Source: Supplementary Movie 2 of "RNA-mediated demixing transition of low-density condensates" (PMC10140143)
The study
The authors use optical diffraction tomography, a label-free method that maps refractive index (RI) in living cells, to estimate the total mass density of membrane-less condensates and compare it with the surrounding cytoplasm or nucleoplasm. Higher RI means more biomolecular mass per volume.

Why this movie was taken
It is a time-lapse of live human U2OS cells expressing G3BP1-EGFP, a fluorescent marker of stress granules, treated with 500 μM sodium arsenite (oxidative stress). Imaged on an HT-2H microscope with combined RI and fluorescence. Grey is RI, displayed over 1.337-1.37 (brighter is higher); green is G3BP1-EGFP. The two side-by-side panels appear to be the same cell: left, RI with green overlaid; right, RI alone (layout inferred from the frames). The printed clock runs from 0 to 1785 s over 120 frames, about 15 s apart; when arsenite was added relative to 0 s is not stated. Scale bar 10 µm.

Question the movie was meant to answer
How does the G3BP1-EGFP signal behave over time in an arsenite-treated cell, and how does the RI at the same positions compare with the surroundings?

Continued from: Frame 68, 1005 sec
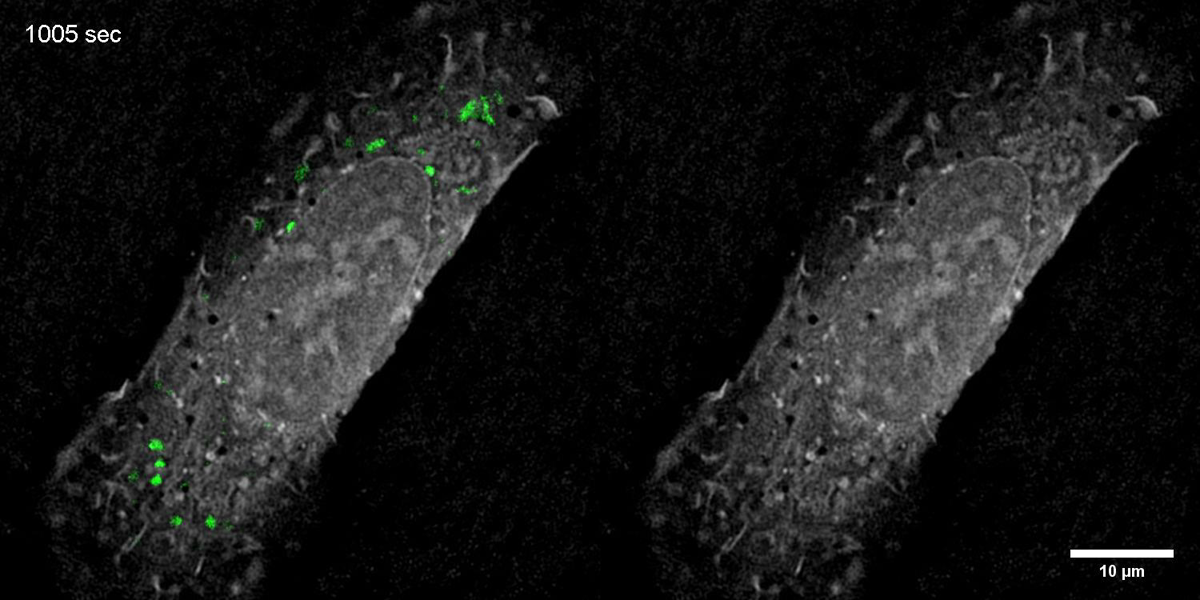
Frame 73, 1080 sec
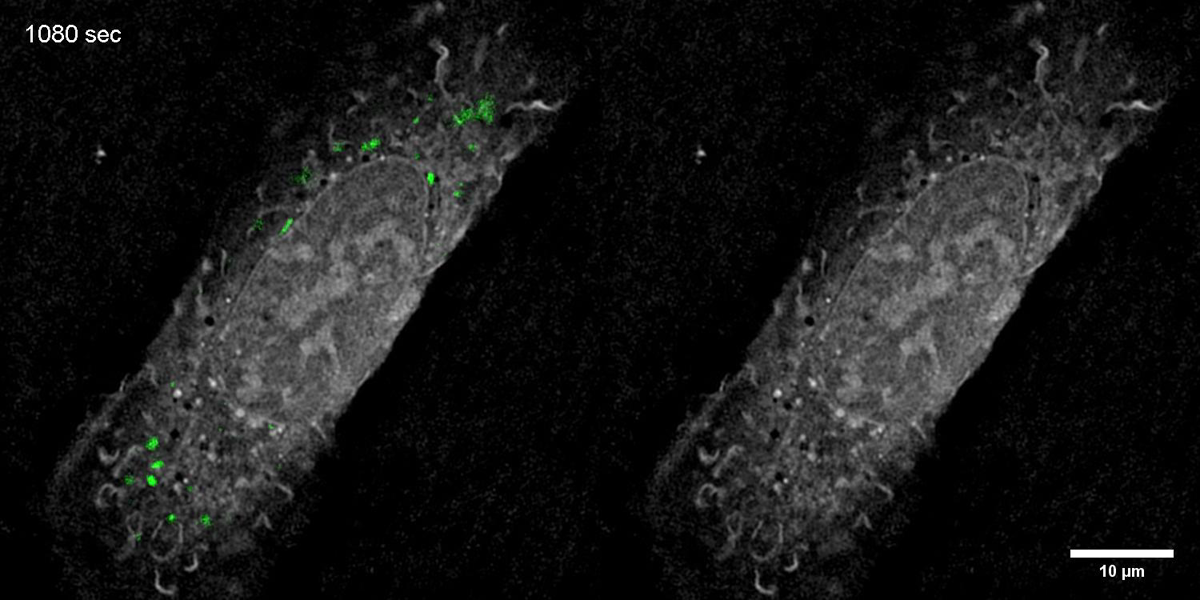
The cell keeps its stress granules, but contact between the main and edge granules is not leading to a rounded, fused body. Over 75 s the G3BP1-EGFP in the combined granule becomes looser and dimmer, its share nearer the cell edge coming to exceed the share nearer the nucleus. Slow exchange between weakly linked mRNA–G3BP1 subclusters could do this, as could tilt through focus: nucleoli and curled threads, probably mitochondria, sharpen at the same time.

Granules against the nucleus look shaped by their surroundings. The one on the nuclear flank stretches along the envelope from about 1050 s, and the one at the tip slides under 1 µm along it, probably squeezed between envelope and organelles. At the opposite pole the row of three remains unfused, while two granules farther out weaken.

The combined granule still shows no refractive-index peak, even as the meshwork beside the nucleus loosens. The adjacent margin turns ragged and the corner fold thins, so ruffling continues.

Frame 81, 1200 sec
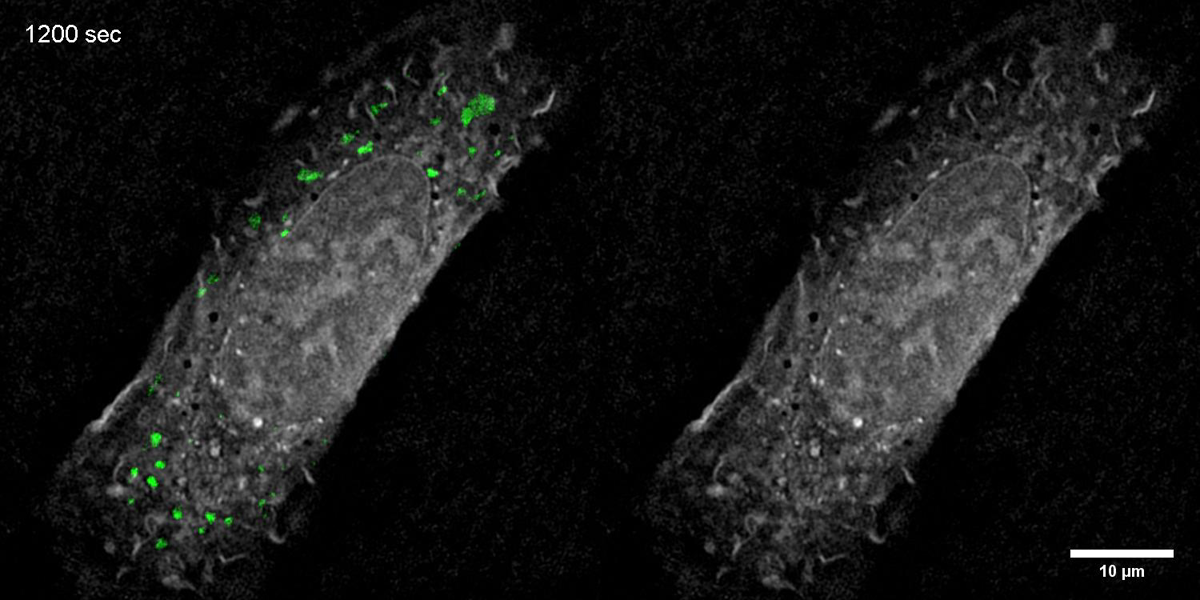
The cell shows a second, abrupt rise in stress granule signal, at the pole opposite the main granules and along the nuclear flank. G3BP1-EGFP coverage creeps up until about 1170 s, then grows by about a third by 1200 s, with little of it in the largest granule. At the opposite pole, the row of three stays unfused, while the outer two granules strengthen by 1155 s and a fourth brightens beside the row by 1200 s. The weakening I noted at 1080 s was therefore temporary. Along the flank, faint puncta appear from about 1155–1185 s, and diffuse granules turn compact by 1200 s. So sudden and widespread a step is fast for new mRNA–G3BP1 nuclei; the nucleoli keep their detail, so the refractive-index plane barely moved, but a change in the depth sampled by fluorescence could have revealed existing granules.

Beyond the nuclear tip, the combined granule regains a brighter G3BP1 signal by about 1125–1155 s, so its loosening was not disassembly. It still has no distinct refractive-index peak. Conversely, a dense body at the opposite end of the nucleus, probably a lipid droplet, becomes prominent without G3BP1: mass and G3BP1 enrichment remain separable.

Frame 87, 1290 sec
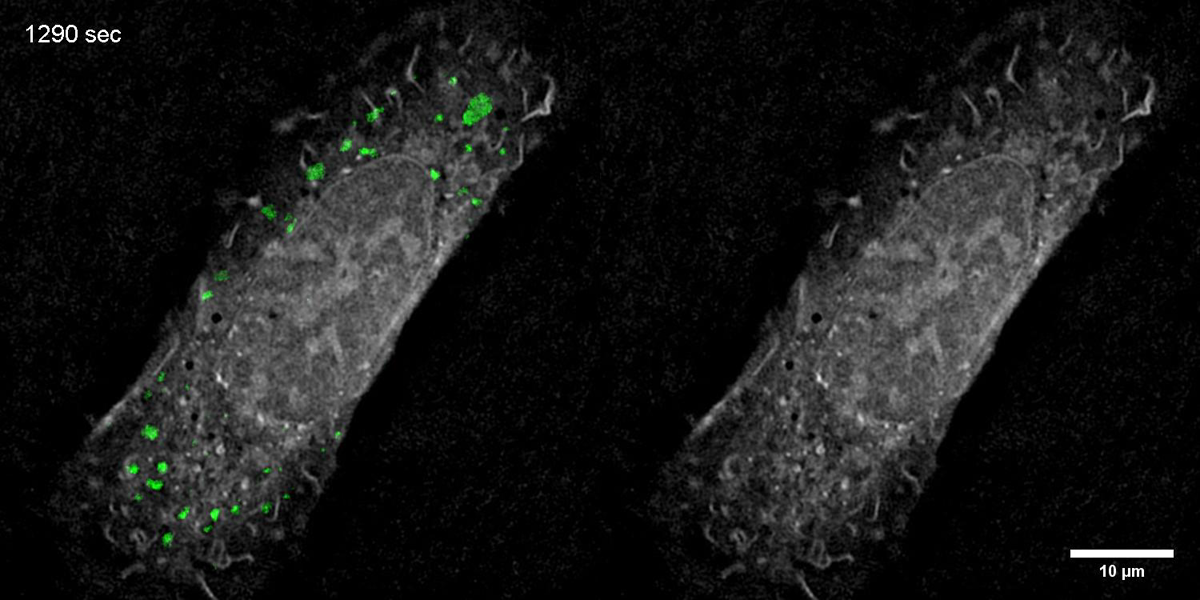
The cell sustains its raised stress granule level, and granules at both poles persist instead of flickering. G3BP1-EGFP coverage edges up by about a tenth after 1200 s, to roughly 42 µm². Most of the faint puncta seen along the nuclear flank at 1200 s are still there at 1290 s. On the far side of the opposite pole, small puncta strengthen from about 1215 s. The nucleoli keep much the same detail, so the refractive-index plane is fairly steady while the probable lipid droplet weakens by about 1260 s. Puncta that last this long are granules and not passing flicker, though their persistence does not show whether they formed at 1200 s or only came into view then.

Beyond the nuclear tip, the combined granule changes from lumpy to a smoother oval by 1260–1290 s, about 3.9 by 2.3 µm, and a stretched flank granule becomes compact by 1260 s. Slow internal relaxation could do this, though earlier compact phases reversed. Closely spaced opposite-pole granules remain separate, so coarsening is slow.

The combined granule still lacks a distinct refractive-index peak: G3BP1 is concentrated there without an obvious gain in total mass. A dense, branched fold sharpens at the nearby margin, probably continued ruffling.

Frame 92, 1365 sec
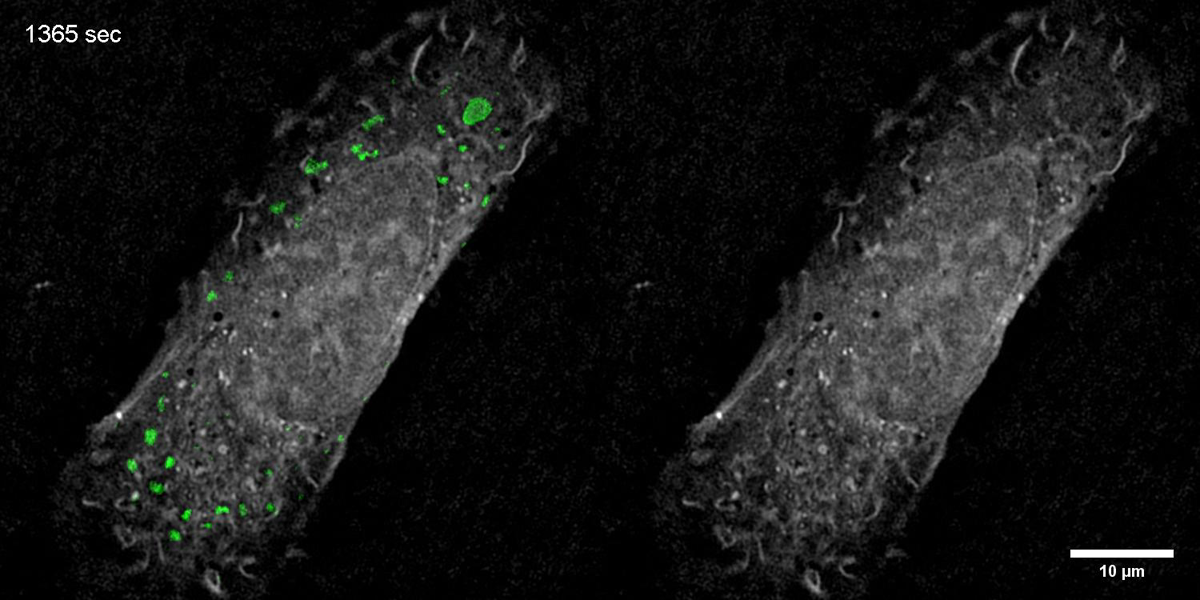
The cell is now holding its stress granule population steady while the largest granule rounds up. Beyond the nuclear tip, the combined G3BP1-EGFP granule loses its ragged narrow end by about 1320 s and is a smooth oval by 1350–1365 s; its length falls from about 3.9 to 3.4 µm as its width grows slightly, to 2.5 µm. This is the strongest sign so far that its joined subclusters are relaxing into one body, probably as mRNA–protein contacts slowly rearrange and interfacial tension acts. The flank granule, by contrast, becomes lobed by 1365 s, so relaxation is uneven. Opposite-pole granules stay separate with little net growth.

Nucleoli fade from about 1350 s as dense specks and a low-index vesicle sharpen near or over the nucleus, indicating a marked shift of the refractive-index plane. G3BP1 barely changes, perhaps because fluorescence samples a thicker slice.

The smooth granule has no refractive-index peak: its interior matches the median of the nearby cytoplasm but is more even, with fewer dense threads and specks than its surroundings. The granule probably excludes organelles while packing about as much total mass as the cytosol it displaces. The sharpened specks are dense without G3BP1.

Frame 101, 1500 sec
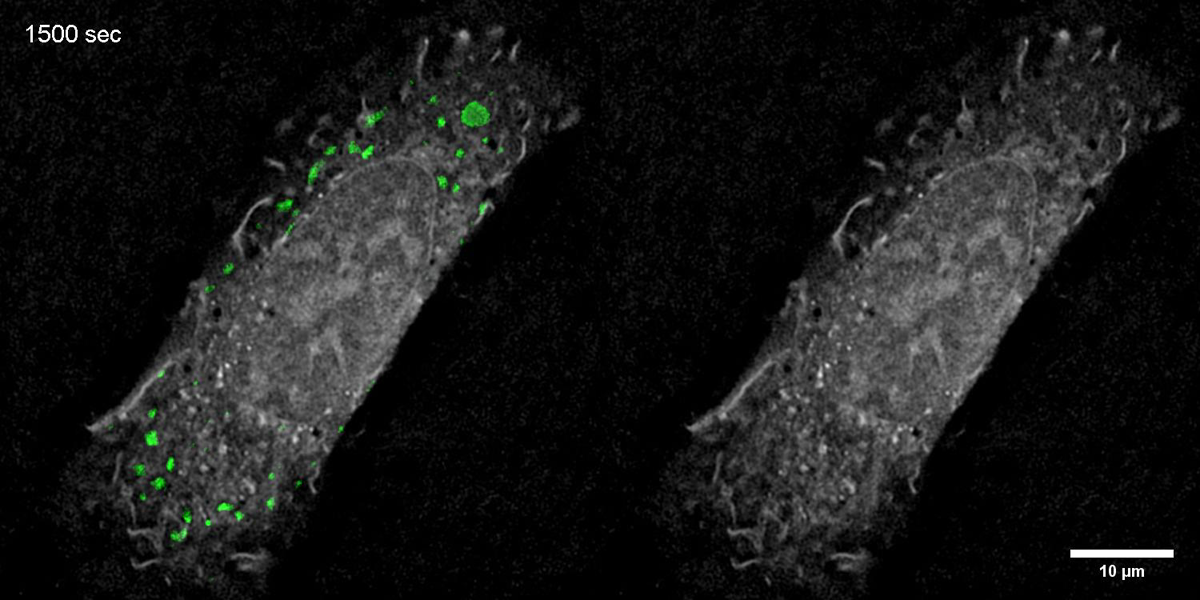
The cell's largest stress granule becomes nearly round, while those squeezed beside the nucleus do not. Beyond the nuclear tip, the combined G3BP1-EGFP granule is still oval at 1410 s, but close to circular by 1455 s and stays so, about 3.1 by 2.6 µm, through 1500 s. This strengthens the case for slow, liquid-like relaxation: mRNA–protein contacts probably rearrange over minutes, allowing interfacial tension to round the joined subclusters.

Along the nuclear flank, the lobed granule stretches by about 1440 s, and a thin G3BP1 streak lines the envelope by 1500 s; crowding between envelope, vesicles and cell margin probably deforms them. Opposite-pole granules remain separate, with little net growth.

Nucleoli and envelope sharpen as a low-index vesicle over the nucleus disappears by 1500 s, so focus shifts again while most G3BP1 persists. The rounded granule has no distinct refractive-index peak. It appears as a smooth patch of ordinary cytoplasmic index with denser organelles at its rim, so its reorganization brings no obvious mass excess. The flank margin extends a curved ridge from about 1410 s, probably ongoing ruffling.

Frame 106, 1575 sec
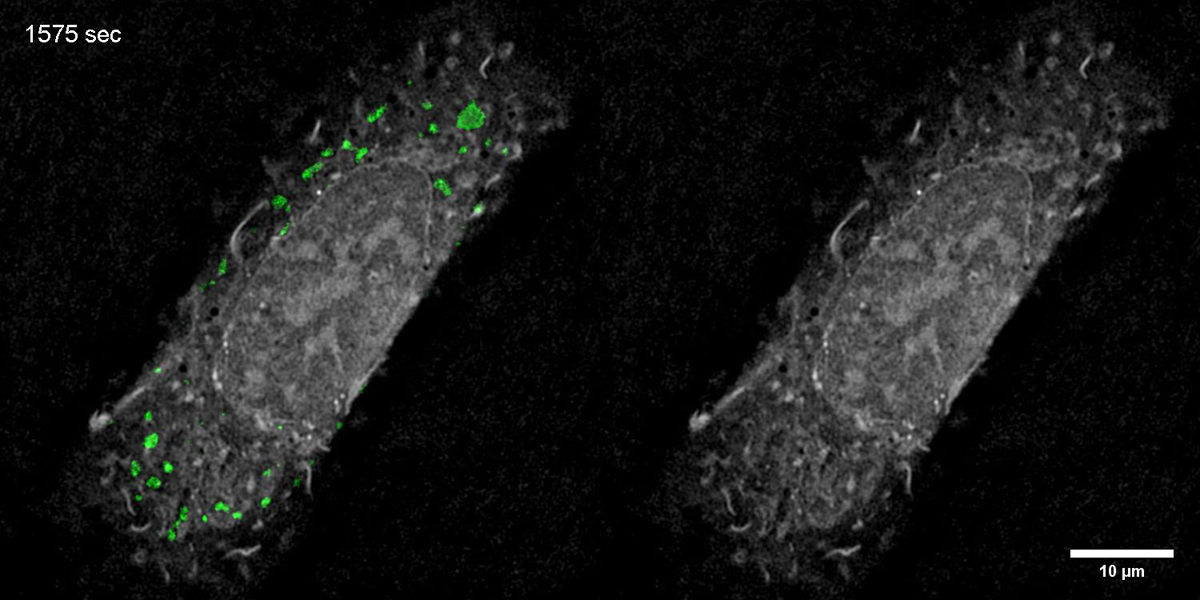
The cell keeps its stress granule population nearly steady, but the granules still deform and join. Beyond the nuclear tip, the largest G3BP1-EGFP granule stays roughly round until about 1545 s, then becomes angular with a pointed end by 1575 s, without losing area. Its mRNA–protein network probably remains soft enough for moving organelles to distort, although a change of focus could expose a less regular section.

Beside the envelope at the tip, two neighbouring granules touch by about 1530 s, and the joined body shortens from about 2.7 to 2.2 µm by 1575 s, consistent with early fusion and slow relaxation. At the opposite pole most granules stay separate, but two near the cell's end stretch toward each other and link into a thin strip by 1575 s. Along the flank, one granule stretches into a strip by 1560 s, again suggesting deformation in the narrow cytoplasm there.

The nuclear envelope sharpens along the flank, so the focal plane is shifting while most G3BP1 persists. The largest granule still shows no distinct refractive-index peak, whereas dense specks along the envelope mostly lack G3BP1.

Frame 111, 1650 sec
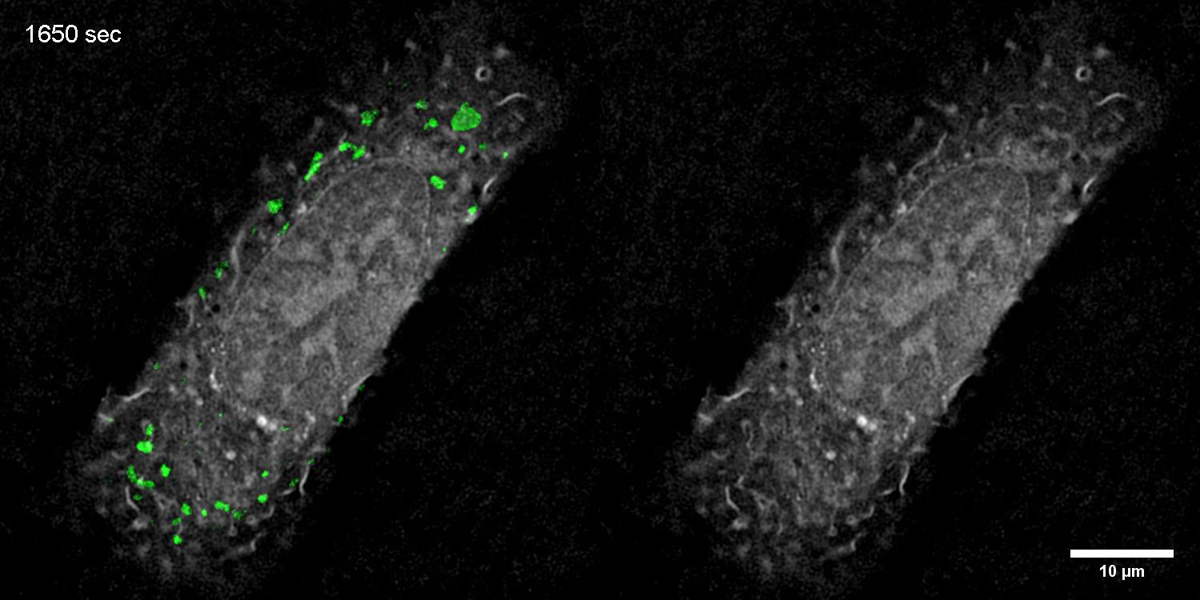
The cell is bringing small stress granules into contact at both ends while G3BP1 coverage barely grows, and not every contact lasts. Along the flank near the nuclear tip, a beaded row of G3BP1-EGFP granules closes into a continuous strip about 4 µm long by 1590–1620 s and stays stretched through 1650 s. At the opposite pole, two granules link by about 1620 s into a lumpy body, and a small one moves against a larger neighbour by 1650 s without yet merging. The strip that had joined two granules near the cell's end instead breaks into separate bodies by 1650 s, so touching is reversible and does not by itself show fusion. Slow mRNA–protein rearrangement or crowding probably holds the irregular shapes.

The pair beside the envelope at the tip tightens into a compact body, about 1.8 by 1.2 µm, by 1620 s, which favours fusion over loose packing. The largest granule remains angular, so its distortion was not momentary.

It still lacks a distinct refractive-index peak. At the opposite end of the nucleus, a probable lipid droplet brightens by 1605 s and appears paired by 1650 s, without G3BP1, by movement or focus change.

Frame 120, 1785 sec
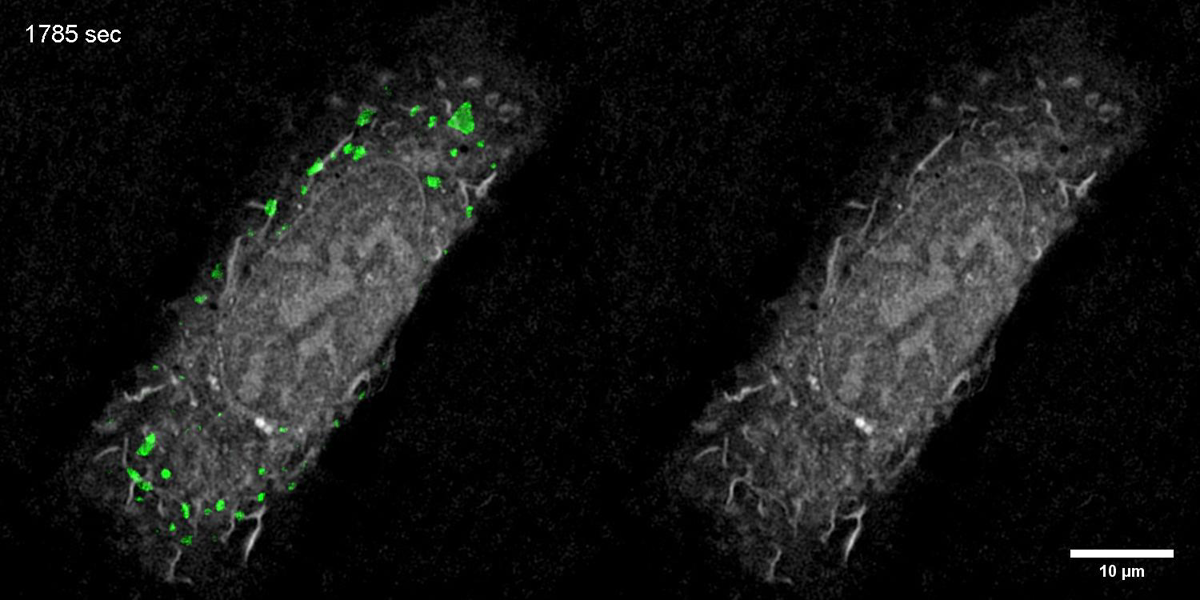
The cell ends the recording by rearranging and coarsening the stress granules it has, with little net gain in G3BP1-EGFP coverage. At the opposite pole, the two granules in near contact at 1650 s become one body by 1680 s; its area about equals the two combined, and it turns from lumpy to a smoother, elongated shape by 1740–1785 s. This makes fusion likely, with mRNA–protein contacts probably rearranging too slowly for full rounding, although close overlap would look similar. Along the flank the opposite happens: the long strip breaks by about 1725 s into a main body about 2 µm long and a smaller one. The largest granule holds an almost triangular outline, probably confined by neighbouring structures.

Dense threads sharpen around both poles from about 1740 s as nucleolar detail changes, so focus shift could reveal these probable mitochondria or membrane folds. One runs along the broken flank strip and another crosses one side of the largest granule, but their refractive index follows the thread, not the G3BP1 shape; the rest of that granule still matches the cytoplasm's median index. Stress granules therefore form, persist and merge here without a distinct refractive-index peak, suggesting total mass density close to that of the surrounding cytoplasm.

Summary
Arsenite probably blocks translation initiation in this U2OS cell; from other work it activates HRI, which phosphorylates eIF2α (PMC5344523), and mRNA released from polysomes joins G3BP1 in stress granules (PMC10824102). At 0 s the cell shows only a few faint G3BP1-EGFP puncta. After a lag, lasting clusters appear beyond one nuclear tip between about 135 and 255 s, and two of them touch by 450 s and join by 495 s. Granules then spread along the nuclear flank and to the opposite pole, persisting there by 615 s. Coverage peaks near 720 s, dips at about 800 s and recovers, probably partly through focus, while existing granules touch, loosen and regather until about 1080 s. A second rise comes largely as one step between about 1170 and 1215 s, too abrupt to read simply as new assembly. The largest granule rounds up between about 1290 and 1455 s but is angular by 1575 s and almost triangular at 1785 s. Late on, some small granules join and probably fuse, while other contacts break again. Nucleoli, themselves condensates, remain dense wherever focus allows them to be seen. In U2OS cells given the same arsenite dose, granules began about 6 min after addition and grew and fused until about 20 min (PMC10824102), a broadly similar course.

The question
The movie answers the first half clearly: G3BP1-EGFP changes from a few faint puncta (0 s) to persistent, coarsening granules at both poles and along the nuclear flank (555, 1005, 1365 and 1785 s), with displayed coverage rising from under 1 to about 46 µm². It answers the second half for the largest granule: from 1260 s its interior index matches the median of nearby cytoplasm, and smaller granules are equal to or slightly below theirs, while nucleoli exceed nucleoplasm by about 0.005 if the display scale is linear. Total mass density is therefore probably close to that of the surrounding cytoplasm despite G3BP1 enrichment. Other work agrees: refractive index did not differ significantly between FUS-labelled granules and nearby cytoplasm in live HeLa cells (PMC8816383), and Raman imaging found similar total concentration in and around oxidative-stress granules, with about 20% more nucleic acid and less lipid inside (PMC11525929). Textured cytoplasm, shifting focus and possible mismatch between fluorescence and RI depth could hide a small difference. Without an untreated cell, the movie alone cannot attribute assembly to arsenite.

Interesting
First, the nuclear-tip pole assembles lasting granules minutes before the opposite pole and keeps the largest one. Local mRNA or G3BP1 supply, or cytoplasmic thickness, could set this. Confidence is moderate to low, because focus may hide early granules. Three-dimensional imaging of many cells with an mRNA marker would test it.

Second, the largest granule rounds, then turns angular, while flank granules stretch beside the envelope and a joined strip there breaks up. Granules may be soft, slowly relaxing networks deformed by organelles or cytoskeleton. Confidence in the shape changes is moderate, but low in the cause. Photobleaching recovery, nocodazole treatment and organelle labels would separate internal viscosity from external force.

Third, the largest granule is a smooth patch in the refractive-index map, with dense threads and specks mostly at its rim until a thread crosses it late. It may exclude organelles while holding about as much mass as the cytosol it replaces, so G3BP1 and mRNA would substitute for other material instead of adding to it. Confidence is moderate for the even texture, which lasts for minutes, and low for the cause, as only one granule is large enough. Mitochondrial and ER labels with volumetric RI of many large granules would decide.

